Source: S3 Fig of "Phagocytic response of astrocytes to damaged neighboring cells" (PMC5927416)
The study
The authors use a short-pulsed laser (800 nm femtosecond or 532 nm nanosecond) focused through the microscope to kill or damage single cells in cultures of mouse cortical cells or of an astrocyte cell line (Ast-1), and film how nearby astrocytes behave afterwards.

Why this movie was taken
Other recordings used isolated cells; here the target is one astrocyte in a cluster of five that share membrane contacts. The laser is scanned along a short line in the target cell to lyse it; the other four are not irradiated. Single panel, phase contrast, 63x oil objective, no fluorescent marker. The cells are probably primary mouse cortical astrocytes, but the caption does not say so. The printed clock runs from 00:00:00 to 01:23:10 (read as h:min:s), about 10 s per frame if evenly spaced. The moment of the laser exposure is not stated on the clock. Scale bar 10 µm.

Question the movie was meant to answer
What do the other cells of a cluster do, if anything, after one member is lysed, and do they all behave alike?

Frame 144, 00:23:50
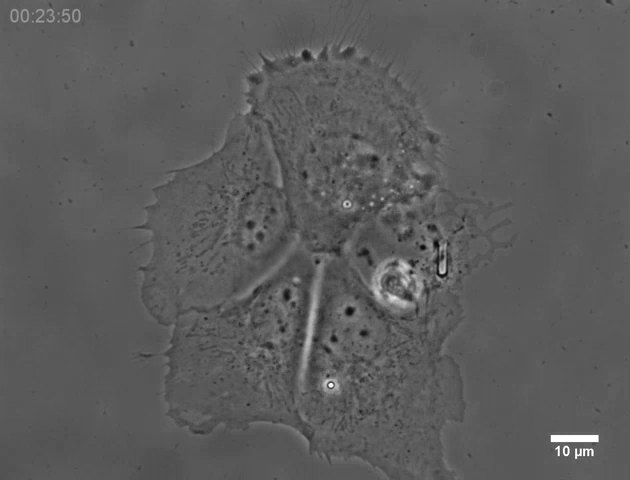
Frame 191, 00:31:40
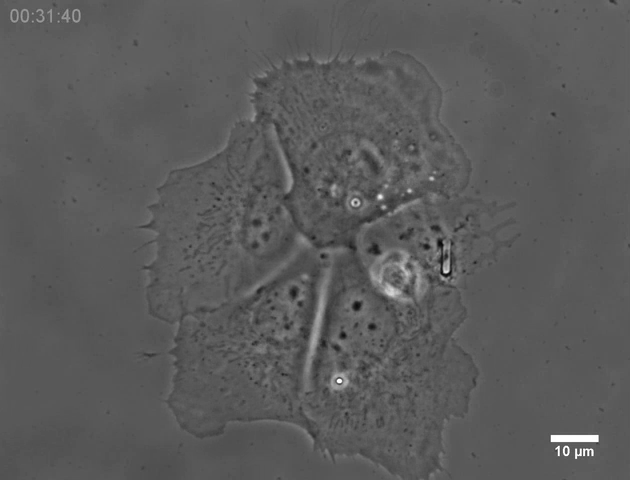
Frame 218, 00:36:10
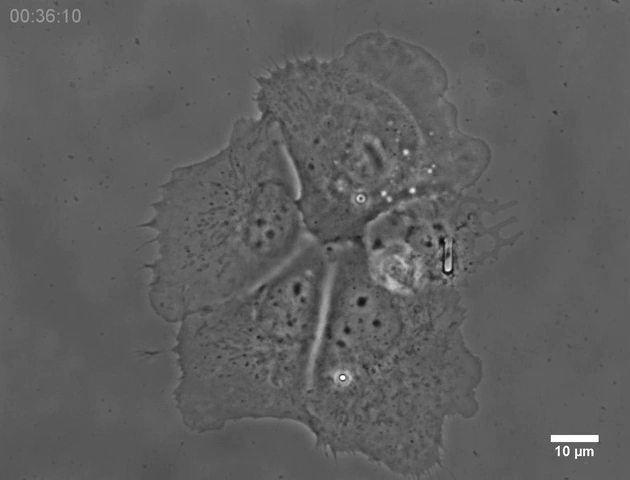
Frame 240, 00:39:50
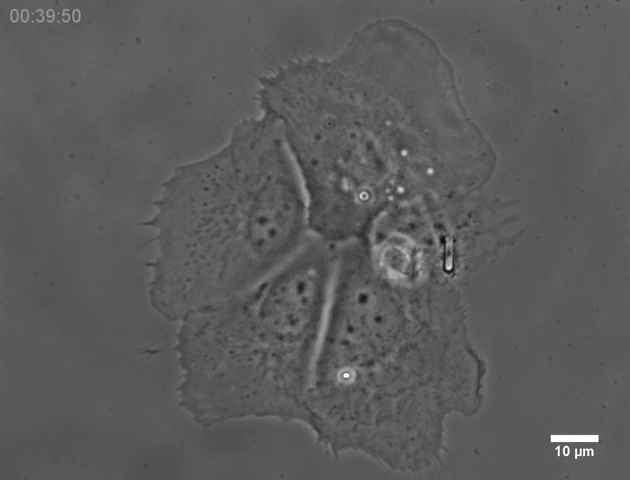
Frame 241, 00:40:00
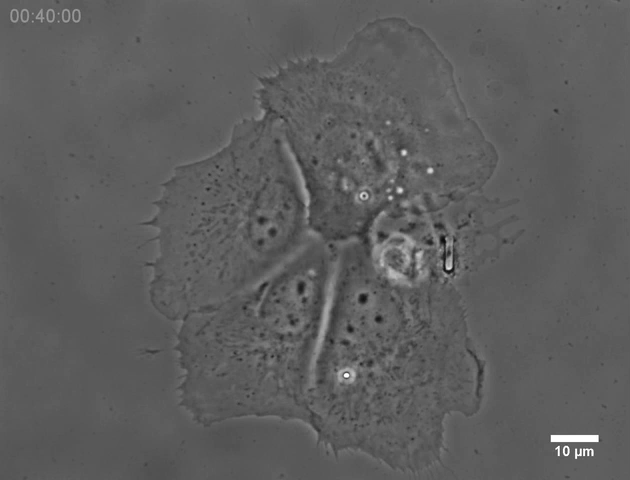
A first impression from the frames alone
The four survivors become one polarised collective that creeps steadily toward the lost cell's place. From about 00:19 to 01:13 the junctional spot creeps about 8 µm toward the scar, near 0.15 µm/min with no obvious jump, then stops. The ring-like spots in the top and lower-right cells move about 6-8 µm in the same general direction, while the left cell's nucleus follows by only about 3 µm and its spiky outer edge lags. The border between the two lower cells tilts, its inner end moving toward the gap while its outer end stays nearly anchored. The movement is therefore sheared and graded, largest beside the gap. Inference: removing one member breaks a balanced outward-pulling ring, so the two gap-flanking cells lead and the opposite two are towed. The left cell's quietness would then be a follower role rather than absence of response.

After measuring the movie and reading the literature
Surviving astrocyte group shifts toward its killed neighbour
In the one filmed group of five astrocytes, the insides and shared borders of all four survivors, including the two the authors call unresponsive, moved about 3 to 8 micrometres toward the side of the cell killed by laser over about an hour, but whether the killing caused this, and whether some cells towed others, is untested.

The tests that would settle the cause, an unlysed cluster and a force or junction marker, do not exist in this material. What follows is one cluster.

At 7.5 min one of five ring-arranged astrocytes is lysed. The first reader saw the survivors creep toward it as a polarised collective, flank cells leading and opposite cells towed. The movement is real in 4 of 4 survivors. With up to 1.5 µm of stage drift removed using background specks, the scar stays still while nuclear patches shift right by 3.6 (left), 4.5 (lower right), about 5 (top) and 5.9 µm (lower left) between 19 and 73 min. The left cell stretches, its outer edge nearly fixed, and the lower border tilts from 9° to 21°.

Several details fail. The lower-left cell, a supposed follower, moves as far as the flank cells. The group does not stop at 73 min. The junction spot's 8.5 µm starts from a 2.8 µm jump the wrong way; measured from before lysis it gains 6.7 µm. The lower-right nucleolus recedes late. Interior motion begins before the top cell's gap-side lamella regrows, which speaks against towing by lamellae as the trigger. Onset order between cells is not resolved.

Did lysis cause it? I compared each feature's pre-lysis speed with 13 later windows of equal length. Rightward speed exceeded baseline in 13/13 for the left nucleus and 12/13 for the top ring, but only 10/13 for the lower-left nucleolus and lower-right ring; along the scar direction the lower cells gave 8-9/13. Some lower-cell features were already moving. So a response is likely in the left and top cells and doubtful in the lower two. My best account, coupled gap-filling in a tiny island, is about 0.5; prior or spontaneous motion is the strongest rival. None of the five other movies has a comparable cluster.

The paper says adjacent cells 'appeared to have replaced' the target but that the other two showed no visible response beyond a slight change in shape. Both nuclei plainly moved. Fig 11 shows the cluster again, without motion data. The Discussion already proposes tension from the retracting target as a trigger for phagocytosis. Loss of tension at an edge, active followers and contact tension are known in other cells. What is left is a measured movement of two cells scored as unresponsive, cause unknown.

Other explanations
Likelihoods overlap and are judgements.
(a) Flank cells lead, opposite two are towed (first reader): 0.15. For: left nucleus moves least and starts late (24-24.5 min). Against: 1 of the 2 supposed followers (LL) moves as far as the flanks and starts no clearly later (whole-nucleus fit 17.5 against 20.5 min for LR); interior motion starts while the top cell is retracting, before its gap-side lamella regrows at about 28-30 min. Contractile pulling by flank cells is not excluded.
(b) Motion already under way or spontaneous: 0.25. For: LL nucleolus 0.10 µm/min, LR ring 0.08 toward scar before lysis; gradient-edge slopes before the laser LL 0.18, LR 0.10 µm/min, although LL's median edge changed only about 1 px and the mask shows none. The paper's control migration, 0.5 µm/min in isolated primary cells, exceeds this drift. Against: left nucleus, top ring and LR nucleolus near zero before, then faster.
(c) Passive pull by the contracting corpse: 0.1. Against: survivors move little or away in the first minutes after lysis; corpse centroid too noisy to time.
(d) Each cell independently attracted by debris, no coupling: 0.1. The authors favour diffusible signals for distance effects. Against: left cell stretches with no visible gap-side protrusion.
(e) Stage or focus: under 0.05 as main cause.

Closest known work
NEAREST: PMC5927416 (source, opened): same cluster; flank cells replace the dead one; tension proposed. Left as new: a measured shift of 2 of 2 cells called unresponsive.
PMC3167843 (opened, passages; 2011): freeing an epithelial edge makes the sheet retract over many cell diameters; its introduction gives the view that edge cells pull those behind. Same: edge loss, tension, transmission. Differs: large epithelial sheets.
PMC6110746 (opened, passages; 2018): followers behind an MDCK wound edge raise traction first and pull on future leaders. Same: cells behind the edge are active. Differs: sheets, forces measured.
PMC2913244 (opened, passages; 2010): neural crest clusters with N-cadherin contacts lose radial symmetry in Sdf1 and move. Differs: chemoattractant, no cell loss.
PMC5988567 (opened, passages; 2018): in colliding neural crest cells traction shifts to the contact and tension builds there, shown by laser cutting. Same: tension across contacts of migratory cells. Differs: separating pairs, contact cut rather than a cell killed.
PMC4552721: abstract opening only.
Searches gave no same-system report; openly licensed titles and abstracts only.

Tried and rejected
Accumulated optical flow: median background error 1.5 µm over the full interval, not used for numbers. Cell-mask area and centroid: top and bottom leave the frame, mask has gaps, and its LL edge disagrees with the gradient edge. Corpse centroid: too noisy. Junction spot as sole marker: slipped after lysis. Onset order between cells: patches of the same LL nucleus differ by 20 min, so no order is claimed. Seed tracking: background median 0.12 µm but 90th percentile 3.6 µm, because some non-cell seeds mistracked or fell on cell edges, so seeds give direction only. S1 drift: one of five specks mistracked, median used.

